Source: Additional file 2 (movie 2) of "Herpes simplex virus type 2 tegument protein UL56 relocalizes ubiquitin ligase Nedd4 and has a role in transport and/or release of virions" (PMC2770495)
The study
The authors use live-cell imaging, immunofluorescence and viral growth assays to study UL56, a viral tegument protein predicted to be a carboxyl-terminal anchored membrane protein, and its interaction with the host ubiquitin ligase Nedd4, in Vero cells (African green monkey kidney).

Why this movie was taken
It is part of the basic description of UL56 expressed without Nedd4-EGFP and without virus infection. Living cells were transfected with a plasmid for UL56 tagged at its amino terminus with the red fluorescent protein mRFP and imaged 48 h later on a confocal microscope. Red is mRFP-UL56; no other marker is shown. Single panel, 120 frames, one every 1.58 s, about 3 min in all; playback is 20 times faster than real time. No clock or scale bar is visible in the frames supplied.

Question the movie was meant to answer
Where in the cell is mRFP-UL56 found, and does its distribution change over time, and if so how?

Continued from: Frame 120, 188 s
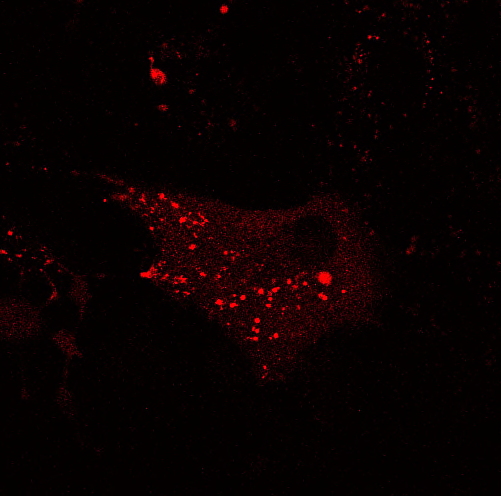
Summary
The host cell distributes mRFP-UL56, without other viral proteins, among mobile cytoplasmic puncta, a juxtanuclear body and a diffuse haze. HSV-2 UL56 is described as a tail-anchored membrane protein facing the cytoplasm [PMC2922189] and has been found at the Golgi and cytoplasmic vesicles [PMC6585060], so the puncta are probably vesicles or endosomes; the haze could be ER or uninserted protein. The puncta behave individually. One ran from the row to the lower trio by 22 s, waited, and returned along the same line at 47–62 s; another turned onto a new path after 41 s; neighbours moved in opposite directions at 49–57 s; and one ran along the nuclear margin, paused, then turned back by 85 s. Such runs, pauses and reversals suggest motors on microtubules, neither of which is labelled. Streaks formed and broke up (66–76 s, 93–106 s, 155–185 s), as tubules or lines of tethered vesicles would. Carriers left the juxtanuclear body (30–38 s, 180–188 s) or approached it (117–130 s); one docked at about 125 s and went back to the row at 139–147 s, without visible fusion. The row, trio and side-corner wedge largely kept their places while smaller carriers rearranged around them.

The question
MRFP-UL56 is cytoplasmic: it lies in puncta, in one large body beside the nucleus and in a weaker haze. Nuclear signal stays at about a third of that in the cytoplasm around it. Its distribution changes locally and continually, because individual puncta move, but not globally over three minutes: bright structures hold about a quarter of the cell's signal throughout, and the signal's mean distance from the nucleus varies by less than 2%. The movie answers clearly that UL56 puncta are mobile; 13–27, 41–62, 112–126 and 139–147 s show this best. It answers only partly where UL56 is, because no organelle marker identifies the compartments, and one optical plane cannot separate every arrival from a focus change. It does not establish the transport mechanism.

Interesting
The juxtanuclear body's outline follows its visitors. It is elongated at 0–27 s with a carrier at its edge, near-round from about 32 s once that carrier leaves, elongated again at 125–145 s with carriers attached, and rounder at 164 and 188 s. It could be an endosomal or Golgi hub, or an aggregate that vesicles touch. Confidence is high for the link between shape and attached carriers, low for identity. Golgi and endosome markers with photobleaching recovery would test this.

The row persists for three minutes although members come and go, and carriers shuttle between it and both the trio and the juxtanuclear body. It could be a docking site or a stable track. Confidence is moderate. Imaging with labelled microtubules, then nocodazole, would test it.

Outside the main cell, beyond its upper margin, a rounded UL56-positive body bears a thin tail, straight at 0 s, kinked by 93 s and a short hook by 172–188 s. It could be a membrane tubule curling or retracting in a dim neighbour, or a cell fragment with a fibre; rotation out of focus could also shorten it. Confidence is low on its nature. A plasma-membrane dye and z-stacks would show which cell, if any, contains it.

